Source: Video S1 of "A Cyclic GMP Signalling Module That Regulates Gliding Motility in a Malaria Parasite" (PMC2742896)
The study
The authors work with Plasmodium berghei, a malaria parasite of rodents. The ookinete, normally a banana-shaped cell, is the motile stage that forms from the zygote in the mosquito blood meal. They delete genes thought to control the messenger cGMP, or add an inhibitor, and examine ookinete shape and movement.

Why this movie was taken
It is the wild type reference for the motility assay, to be compared with mutants. Ookinetes were cultured in vitro from gametocyte-infected mouse blood, mixed with an equal volume of Matrigel (mouse extracellular matrix gel) and sealed under a cover slip. The gel is meant to prevent passive cell movements. Single panel, differential interference contrast, 63× objective, no fluorescent marker. One frame every 5 s for about 10 min; printed clock from 00:00:00 to 00:09:54. Scale bar 10 µm. The paper does not identify the other cells in the field.

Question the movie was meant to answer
What, if anything, does a wild type ookinete do in this gel over about 10 min, in position, orientation and shape?

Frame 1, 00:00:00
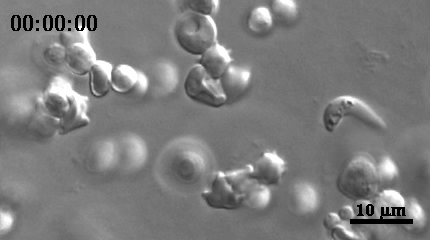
A single wild type ookinete lies in the gel among what are probably mouse blood cells, some dimpled like red cells and some crenated, held at different depths. The ookinete has completed its transformation from a round zygote: it is a smooth, curved cell about 9 µm from tip to tip, broad at one end and tapered at the other. Dark granules in the broad half are probably haemozoin, left from haemoglobin digestion in the blood stage. I cannot tell from one still image which end leads.

In other work, subpellicular microtubules and the inner membrane complex beneath the plasma membrane maintain this elongated form. Ookinetes have no cilia or flagella and glide instead: micronemes secrete adhesins such as CTRP at the apical end, and myosin A, anchored to the inner membrane complex, drives actin and the attached adhesins rearward, pushing the cell forward. In the mosquito, this carries the parasite to and through the midgut wall. cGMP, acting through protein kinase G, is thought to help switch the motor on, so this cell sets the baseline for the mutants.

For now, its form is that of a mature, intact ookinete, but one frame cannot show whether the motor is running. The neighbouring cells provide fixed references: displacement relative to them would indicate active movement rather than drift.

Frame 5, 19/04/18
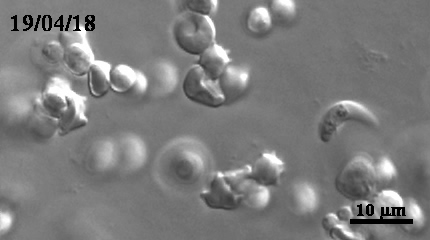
The ookinete is already gliding, and its broad, granule-rich end leads. Over about 20 s, judged from the frame interval because the printed clock has switched to a date, that end advances about 1.5 µm while the tapered end follows by about 1 µm. The cell swings by roughly 15° as it travels along its own curve. The advance is progressive, without a visible pause, at about 3 to 5 µm per minute. The surrounding cells share only a shift of about 0.2 µm, so flow or stage drift cannot explain it.

The leading end is therefore probably the apical one, where adhesins would be secreted and then pulled rearward by myosin A. The cell keeps its crescent form and the granules travel with it, so it neither crawls by protrusions nor shows a squeezing wave. Its stiff cortex presumably transmits the push and steers it into an arc. Whether this becomes a circle or a helix through the gel is not yet visible.

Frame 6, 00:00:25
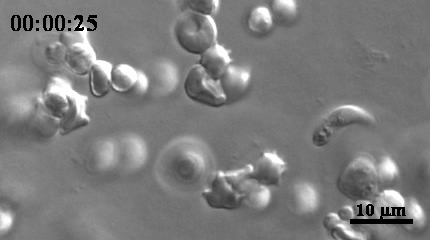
The ookinete is still gliding with its granule-rich end in front, but its outline now changes as it advances. Relative to the neighbouring blood cells, the leading end has moved about 1.5 µm and the tapered end a little less than 1 µm. The tip-to-tip distance has therefore grown by roughly 1 µm as the crescent opened in projection.

A shallow waist has also appeared about 3 µm behind the leading tip, separating one granule cluster from another. The cortex may be bending as the front pushes through a tight spot in the gel, but a fairly stiff, curved cell that rotates about its long axis would also change its outline and the apparent grouping of granules. It could equally be sliding along a curved track of its own making, so that the bend belongs to the path. A true constriction should stay in place in the gel and pinch both sides of the cell, a bend should dent only the hollow side, and rotation should keep rearranging the granules.

The motor is clearly engaged. Averaged over 25 s, the speed is probably nearer 7 µm per minute than my earlier estimate.

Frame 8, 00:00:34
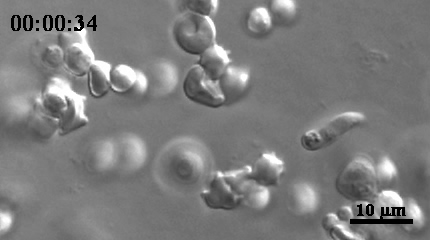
The ookinete keeps gliding with its granule-rich end in front, and it now looks as though it is rolling about its long axis as it goes. Relative to the neighbouring blood cells, the leading end advances about 1.7 µm and the tapered end slightly less in 9 s, roughly 10 µm per minute. Most of this comes in the first 5 s, so the thrust may be uneven.

The crescent flattens into an almost straight rod, the front looks broader, and the second granule cluster fades while the front cluster stays prominent. The waist also becomes shallower and does not remain at a fixed place in the gel as the body passes. That weakens my idea of a tight spot squeezing the cell. A curved, fairly stiff cell turning its bend toward or away from the viewer would look like this, although true straightening remains possible. Rolling coupled to advance would suggest a helical path, perhaps because the motor pulls adhesins obliquely around the cortex. Return of the curve, especially on the opposite side, would support rotation.

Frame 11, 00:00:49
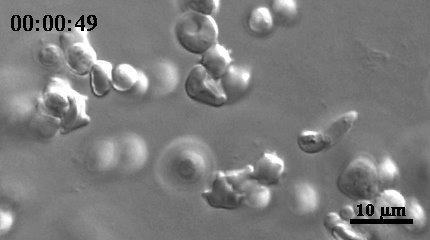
The ookinete keeps gliding with its granule-rich end in front, but that end has slowed in projection and the rear is catching up. Over 15 s, relative to the blood cells, the front gains only about 1 µm (roughly 4 µm per minute) and the tapered end about 1.4 µm, spread fairly evenly over the interval. The cell therefore shortens slightly in projection as its bend comes into view.

The nearly straight rod bends again, its hollow side now facing away from the large cell nearby, whereas the tapered end had curved slightly toward that cell. Together with the reappearing second granule group, this favours rolling about the long axis, though active bending would look similar.

The waist deepens and stays at nearly the same place in the gel while the lobe ahead of it lengthens from about 3 to 4 µm. It dents mainly the hollow side, while the opposite edge runs smooth past it, so it is probably the inner angle of a bend and not a ring of gel pinching the cell. A curved cell that screws forward along its own track would slide through such an angle just like this. The motor keeps working throughout.

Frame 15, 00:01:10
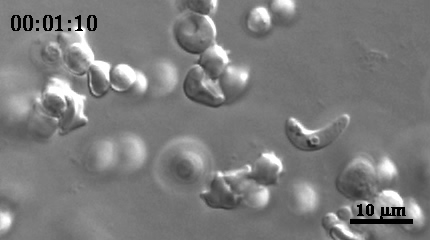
The ookinete keeps gliding with its granule-rich end in front, and its path turns sharply as rolling brings the full crescent into view. Over 21 s, relative to the blood cells, the front moves about 3.5 µm and the tapered end about 1 µm. The front advances slowly at first, then swings almost 2 µm in the last 6 s, so part of that jump is probably reorientation into the focal plane as well as thrust.

The whole outline is now sharp, the front looks slimmer, and a ring-like granule appears at mid-body, behind the front cluster. All this fits a stiff, bent cell rolling and bringing its front into the focal plane, though active bending may add to it. The waist has become the inner angle of the bend, while the outer side is smooth, as expected for a curved cell and not for a gel constriction. Rolling while advancing would be expected from obliquely directed motor force acting on a twisted cortex. In other work ookinetes have a corkscrew-shaped body over twisted microtubules and glide along helices (PMC4286792), but here a helical path still needs a repeating cycle.

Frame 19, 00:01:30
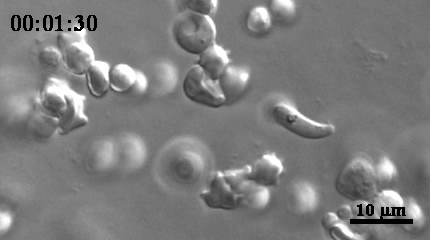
The ookinete keeps gliding with its granule-rich end in front, and it now steers that end out of the focal plane, so its path is three-dimensional. Over 20 s the front advances about 2.5 to 3 µm and the tapered end about the same (roughly 8 to 9 µm per minute), without a pause, and the cell's axis turns by about 20°.

The front blurs and gains a halo only in the last 10 s, while the granules behind it appear closer to the tip, as expected if the front tilts and is foreshortened. The crescent opens at the same time, with its hollow still on the same side. Rolling of a stiff, bent cell explains much of this.

For a few seconds the inner angle of the bend stays almost fixed in the gel while the length ahead of it grows from about 4 to 5 µm. No local hold is needed for that: a corkscrew-shaped cell sliding along its own curved track would pass each part of its body through the same bend. Adhesins gripping the matrix there, or flexing of the body, could look similar, but the unbroken advance of both ends suggests that nothing is arresting it.

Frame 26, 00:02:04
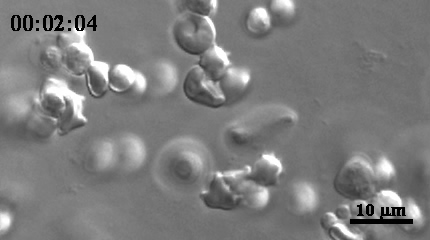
The ookinete drives its granule-rich front out of the focal plane and draws the rest of its body after it, as expected for a corkscrew path through the gel. The front blurs first, then the mid-body, and by 02:04 the tapered end, while the blood cells keep their focus, so the parasite itself changes depth.

Its hollow side, which faced away from the crenated clump, now faces toward it, and the axis has swung by roughly 35°. This reversal was my test for rotation, and it favours rolling of a stiff, bent cell over simple bending. It also restores the side the hollow faced at the start: the cell has gone from one side (about 00:20) to the opposite side (01:10) and back (about 01:50), so one turn takes roughly 1.5 min and covers about 10 µm along the path's axis. Motor force directed obliquely around a twisted cortex could couple roll to advance. In other work wild type ookinetes in Matrigel complete a helical loop in 1.6 ± 0.4 min with a pitch of 12.6 ± 4.2 µm (PMC4286792).

In projection the front travels about 8 µm and the tapered end about 6 µm in 34 s, averaging 11 to 14 µm per minute. In the last 10 s the front granules sharpen slightly, so the front is probably returning toward focus.

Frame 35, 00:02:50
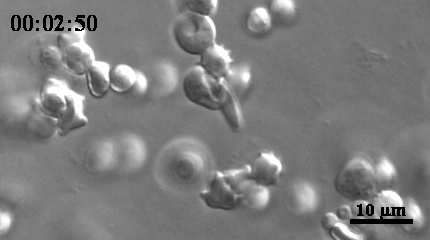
The ookinete climbs back into focus and repeats the phase it showed about 65 s earlier, this time with the blood cells in its way, so the path is now clearly helical over at least one cycle. By 02:15 to 02:19 the front rises first and points the same way as at 01:10 to 01:20, with the hollow on the same side and a mid-body bend of about the same angle (roughly 60°), after advancing about 10 to 11 µm. A strong bend that recurs at the same phase fits a stiff, corkscrew-shaped cell better than flexing at an obstacle.

The front reaches the creased cell by 02:19 with the rear still out of focus, and contact does not stop the motor: the granules move at roughly 20 µm per minute between 02:19 and 02:34, the fastest advance so far. The tapered end then slows from more than 10 to about 5 µm per minute by 02:50, perhaps because the crowded cells resist passage, though tilting could hide some advance. The hollow side reverses again by 02:50, as the cycle predicts.

The creased cell's fold changes where the parasite overlaps it, suggesting pressure, but its position holds. The frames cannot distinguish squeezing between cells from passing over or under them, and they do not show invasion.

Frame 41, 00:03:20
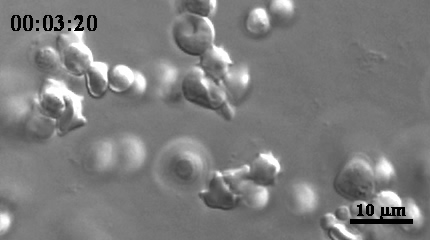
The ookinete keeps gliding and is drawing its rear through the blood cell group, probably passing above or below the creased cell rather than stopping against it. Relative to the blood cells, the tapered end advances about 2 µm in 30 s, at roughly 3 µm per minute initially and nearer 5 µm per minute later. The length still exposed behind the creased cell roughly halves, while that cell and its crenated neighbour stay put.

From about 03:05 to 03:10, a blurred dark patch grows on the far side of the creased cell and strengthens by 03:20. It lies about 10 µm from the tapered tip, close to one body length, so it is probably the granule-rich front emerging at another depth. This favours passage over or under, which my last note left open; some of the slow rear movement may then be travel in depth rather than resistance. A sharp front reappearing there would confirm it; invasion is still not evident.

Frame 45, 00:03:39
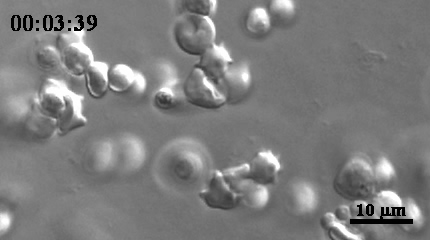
The ookinete completes its passage beneath or above the creased cell, and its granule-rich front climbs back into focus on the far side, confirming the emergence I predicted. The tapered end creeps less than 1 µm over the first 10 s, moves nearly 1 µm in the next 6 s, then disappears behind the creased cell as the front sharpens and advances. Both ends stay about 9 µm apart while visible, so one continuous body is probably being driven through.

The front now looks like a compact disc of granules about 2.5 to 3 µm wide, with a blurred shadow trailing behind. It is therefore probably seen nearly end-on, with the body tilted steeply through the gel.

The creased cell shifts roughly 0.3 µm and becomes more triangular as the parasite leaves, so its position does not hold entirely. It was probably pressed and is recoiling or tilting. It remains whole, and the parasite emerges beyond it, which favours passage alongside rather than invasion.

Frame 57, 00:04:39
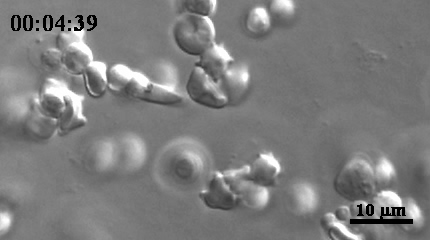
The ookinete levels out beyond the creased cell in the same corkscrew phase it showed at 02:09 to 02:24, then glides on until its granule-rich front meets the next cluster of round cells. Again the front rises first, points the same way and carries its hollow on the same side, about 90 s after the previous rise and some 11 µm further on. Passing the creased cell therefore did not visibly disturb the cycle. The projected length grows from a 3 µm disc to about 6 µm by 03:50 and 9 µm by 04:20, with the tapered end coming into focus last, so a steeply tilted body is swinging flat and not elongating.

The prominent mid-body granule moves at roughly 11 to 12 µm per minute until about 04:29, then about 4 after the front overlaps the round cells. The tapered end gains only about 0.4 µm in the last 10 s. Contact may be resisting the still-active motor, though renewed tilting could hide movement.

That granule also crosses from mid-width to the hollow edge as the crescent nearly straightens, supporting rolling. The creased cell stays intact and its fold softens once the parasite has left, consistent with relief from pressure. Entry into a round cell is not evident.

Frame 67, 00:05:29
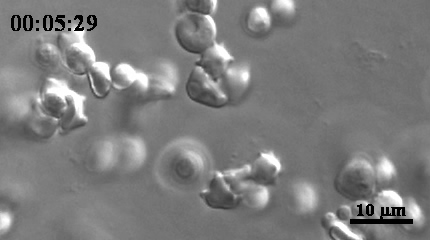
The ookinete takes its front past the round cells at another depth and swings it through a wide turn, probably the next loop of its corkscrew path with some deflection by the contact. The front blurs, leaves the focal plane and turns toward the out-of-focus pair of cells in the same order as at 01:25 to 01:54, when nothing touched it. Here it swings further sideways, almost 7 µm compared with about 5 µm, so the round cells may have widened the turn. A blurred dark shadow beyond them by 05:05 becomes a streak by 05:14, at a steep angle to the rear; it is probably the defocused front half.

The tapered end gains only about 0.4 µm in the first 25 s. It then advances about 1.4 µm along its own heading by 05:29, roughly 3 to 4 µm per minute, drifting only about 0.5 µm sideways as it blurs. The rear therefore follows the front into the turn without pivoting at the contact, and the slow start may reflect travel in depth more than resistance.

The adjoining round and elongated cells shift about 0.5 µm rearward, more than cells farther away. Pressure relief, or adhesins gripping them and pulling backward, could do this. The round cells remain whole, with no sign of invasion.

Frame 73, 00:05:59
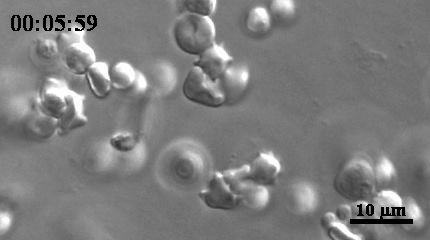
The ookinete completes its turn and drives its granule-rich front back into focus, confirming that the blurred streak was its front half. The front first advances about 2 µm in 20 s, roughly 6 µm per minute, while still out of focus. A dark granule sharpens at 05:50, then a compact granular disc forms and extends sideways by 05:59, so the front is rising steeply through the gel and beginning to level out. It overlaps the pair of cells, but they stay blurred and in place, which suggests passage at another depth.

The rear follows around the corner, moving inward about 4 µm, fastest from about 05:40 to 05:55, and the near-right-angle bend opens. The front now hooks the opposite way, so the body outlines an S. That is what a corkscrew-shaped cell on a helical track should look like, and the end-on rise into focus is the one already seen at 02:09 and 03:34. It comes more than two minutes after the last rise, so this loop is slower and wider than the earlier ones, perhaps because of the contact with the round cells. They remain whole after the rear leaves, favouring passage alongside them rather than invasion.

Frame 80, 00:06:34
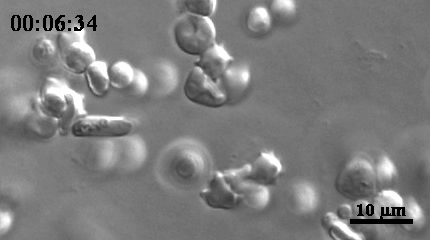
The ookinete finishes its turn by drawing its rear up into the focal plane, then glides nearly flat into the crenated cells. Its projected length grows from about 4 to 9.5 µm as the blurred trailing streak shortens and the granule-poor rear sharpens last, so a steeply tilted body is levelling out and not elongating. The front advances about 6.5 µm in 35 s, at roughly 7 to 14 µm per minute without a pause.

The hollow lies on the same side as it did each time the front rose before (01:10, 02:19 and 03:54), then the crescent straightens almost to a rod, as it did after each earlier rise. The cell therefore resumes the same corkscrew phase even after a slow, wide loop, which points to the shape and twist of the cell setting the path, with obstacles mainly altering its timing and heading.

From about 06:25 the front reaches the crenated cells but keeps moving at about 10 µm per minute. The nearest spur shifts aside and its outline changes by 06:34, probably because the motor pushes the parasite against it, although overlap could hide part of it. No entry into a cell is evident.

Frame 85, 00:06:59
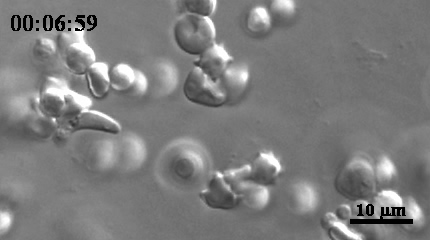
The ookinete bends around the crenated cells and drives its granule-rich front past them into another depth, without stopping. The front turns toward the out-of-focus pair by 06:44, then blurs from 06:55 while the rear stays sharp, and the hollow reverses. In open gel the cell did the same about 15 to 30 s after its front rose (01:25 to 01:50), so this dive is probably the next phase of the corkscrew, with the crenated cells adding some deflection. The tapered end slows to about 1 to 2 µm per minute around 06:40 to 06:44, then recovers to about 5 to 6, as if the turn briefly resists the motor.

The prominent granule advances at about 11 µm per minute, and its distance from the tapered end grows from roughly 4.5 to 7.5 µm. The larger value is close to the 6 to 7 µm seen when the cell lay flat before 01:30, so the granule is probably regaining its usual place as the rear untilts and rolls. A forward flow of cytoplasm is not needed.

The crenated cell's spur broadens and its corner swings about 1 µm rearward along the parasite, strengthening the case for mechanical contact. Pushing, or rearward-moving adhesins gripping that cell, could do this. Entry into a cell is not evident.

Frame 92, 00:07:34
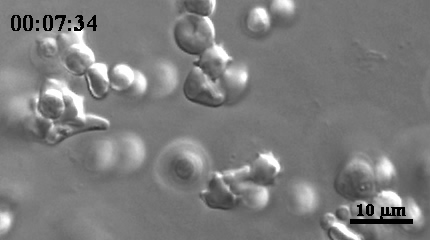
The ookinete brings its granule-rich front back into focus beyond the crenated cells, then almost stops, its longest slowdown so far. The tapered end first advances at about 5 to 6 µm per minute, but only about 0.3 µm over the last 15 s, while front and granules also gain little. Because both ends slow while sharply outlined and about 9.5 µm apart, tilting is a poor explanation. The motor may have weakened, or it may be pushing against a hold.

A hold is plausible: the crenated cell's corner, which had swung rearward, is drawn down against the parasite's mid-body and slightly forward, where the narrowed rear emerges. Adhesion or wedging could do this, though overlap may mimic attachment.

The granules stay about 7 to 7.5 µm from the tapered end with the body nearly flat, much as they did in the open gel at the start, so the cell's contents have kept their usual arrangement through the squeeze. Entry into a cell is not evident. Renewed gliding would show this was only a pause.

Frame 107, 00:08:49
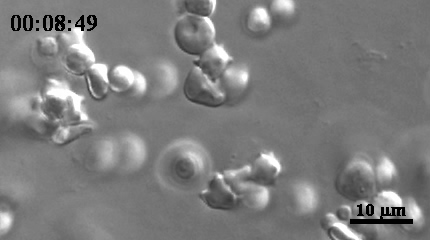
The ookinete is still being driven, but slowly, and it is probably turning its granule-rich front into another depth beside the crenated cells. Its tapered end creeps forward about 1 to 2 µm per minute until about 08:30, then about 3 to 4 µm per minute, while the front makes no sideways progress and even draws back about 0.5 µm. Projected length falls from about 9.5 to 7 µm, the granules condense and fade into a smooth, rounded front, and the rear softens. A tilt of roughly 40° would explain this, though some compression of a flexible body against a held front is also possible.

So my near stop was probably a slow turn in depth rather than a motor shutdown, although the recovery at the rear is slight so far. The visible rounded end may be only the part of the body that curves out of focus, with the true front already beneath or above the clump.

The crenated corner stays beside the mid-body, then lifts slightly as the rear passes, consistent with a loosening contact. The neighbouring round cell also blurs and roughens, perhaps because it is tipped, but a small focus change may contribute. Invasion is not evident.

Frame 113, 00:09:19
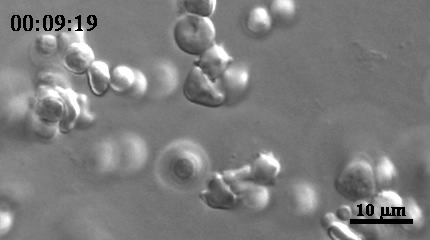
The ookinete resumes faster gliding and dives almost wholly out of view against the crenated cells, its front probably already passing beyond them. Its tapered end gains about 0.5 µm by 09:00, then about 0.8 µm every 5 s, roughly 10 µm per minute. The exposed length shrinks from about 7 µm to 3 µm by 09:10, and the last of the rear fades by 09:19. This supports a slow turn followed by a dive, rather than motor failure.

From about 09:15 a faint, curved shadow appears on the far side of the clump. It lies about 10 µm from where the rear vanished, one body length away, so it is probably the front emerging at another depth.

The round cell and its spiked neighbour move apart by about 1 to 2 µm from 09:10, the round one sharpening and the spiked one blurring, and the nearby elongated cell shifts about 0.5 µm. A fold sharpens between them; it could be part of the parasite, but it is more likely the crenated cell being tipped. The parasite is therefore probably wedging past them. The overlap cannot exclude invasion, but both cells still appear whole.

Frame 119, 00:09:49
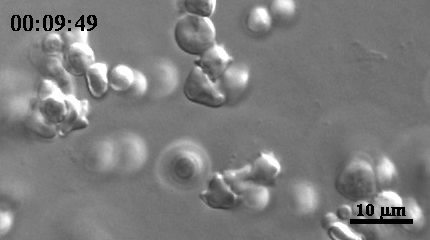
The ookinete is probably still gliding at another depth, emerging beyond the crenated cells as a broad, blurred arch that reaches toward the small round cell past them. The faint shadow there at 09:19 becomes an arch by 09:30, its leading margin advancing about 2 µm in 11 s. That margin then gains little, while the arch opens into a straighter body with two dark patches, perhaps granules. Rolling on along the corkscrew path would open an arch like this, and flexing in the tight space could add to it, but defocus hides which end is which.

The fold that lay between the round and spiked cells stays within the clump, so it was a blood cell. Between 09:25 and 09:30 the spiked cell snaps back into focus and regains nearly the outline and place it had before the parasite reached it. Such a sudden return, just after the rear vanished, is good evidence that the parasite had been pushing it aside. The small round cell shifts by nearly 1 µm, but it has drifted and changed its markings as much while the parasite was far away, so its movement says little. The neighbours still look whole, with no clear invasion. Over nearly 10 min this wild type cell has combined persistent propulsion with a repeated helical cycle, slowed and diverted among other cells.

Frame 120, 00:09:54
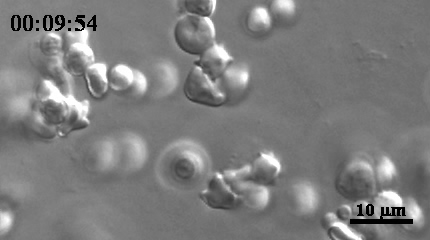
The ookinete is probably still extending from the crenated cells toward the small round cell, though its front gains little in these last 5 s. The blurred body straightens slightly, its upper dark patch fades and its far end meets or overlaps the small round cell, as a slowly rolling, bent cell could do. That cell moves another 0.2 to 0.3 µm and shows internal bands, but it has drifted and changed its markings throughout the movie, so a push cannot be inferred. In the clump, the round cell's rim becomes broader and wrinkled while more distant cells hold still; local contact with the parasite could do this, and so could a slight tilt of that cell. Invasion is not evident.

The movie therefore ends without a convincing motor stop. Over about 10 min, this wild type cell changes position, heading and depth under its own power, rolling along a corkscrew path as it threads past its neighbours. Its speed varies from about 1 to 20 µm per minute, so a brief pause in a mutant would not by itself indicate a defect; sustained loss of displacement would.

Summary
This wild type ookinete is a crescent-shaped cell that propels itself by gliding. In other work, myosin A anchored to the inner membrane complex drives surface adhesins rearward, and protein kinase G is the effector through which cGMP sustains ookinete gliding (PMC3942320); none of these molecules is visible here. Its granule-rich end, probably apical, leads throughout.

The cell screws through the gel along a corkscrew path. Its front rises into focus at about 01:04, 02:09, 03:34 and 05:50, each time carrying its hollow on the same side, and between rises it rolls over, sinks and reverses the hollow. The first two loops take about 65 and 90 s and advance about 10 µm each; the third is slower and wider. Along the way the cell passes over or under a creased cell (about 02:19 to 03:39), goes past round cells (about 04:30 to 05:55) and reaches the crenated clump at about 06:25. It nearly stalls from about 07:20 to 08:30, resumes at about 10 µm per minute, and dives from view by 09:19. A blurred body emerging beyond the clump, one body length away, is probably the same cell.

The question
The movie answers clearly for position and heading, and largely for shape. The ookinete moves actively: by 06:59 its front lies about 43 µm from its start, a net average near 6 µm per minute, while most blood cells hold position. It turns and changes depth repeatedly. Its outline alternates between crescent, near-rod and bend, without amoeboid protrusions. Because the same outlines recur at the same phase of the cycle, they are mostly views of one fairly stiff, curved, rolling cell; some flexing at contacts remains possible. The rhythm agrees with three-dimensional tracking of wild type ookinetes in Matrigel: loops of 1.6 ± 0.4 min, pitch 12.6 ± 4.2 µm, left-handed (PMC4286792). One focal plane cannot show handedness, and the loops here are not perfectly regular. The final position at 09:54 is uncertain. One cell gives a reference, not the range of wild type behaviour. In the companion movie of a gcβ mutant, the cell creeps only about 3 µm in the same time.

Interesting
1. The bend stays in place in the gel for several frames while the body slides through it (around 00:35 to 01:00 and 01:10 to 01:20), as if the cell follows a track set by its own shape. In other work the ookinete body and its microtubules are twisted, and a mutant lacking the cortical protein IMC1h moves along roughly straight paths (PMC4286792). I am fairly confident that roll and advance are coupled. Fast three-dimensional imaging with a cortical mark could measure roll per distance and show whether each body segment follows the one ahead.

2. The third loop, past the round cells, takes about 135 s and swings wider than the first two, yet the cell then resumes the same phase. Obstacles may therefore change timing and heading without resetting the cycle. My confidence is moderate. Cells in channels or pillar arrays of defined spacing could test this.

3. Neighbouring cells deform during contact, and the spiked cell of the clump springs back nearly to its earlier place and outline by 09:30, so the parasite exerts force on what it passes. The stall occurs beside that clump, so adhesion or wedging may limit speed there. I am moderately confident of contact force, but not of adhesion. The small round cell beyond the clump drifts even when the parasite is far away, so its late shift is not evidence. Bead-loaded gels with traction mapping, with and without red cells, and adhesin mutants that still glide could test this.

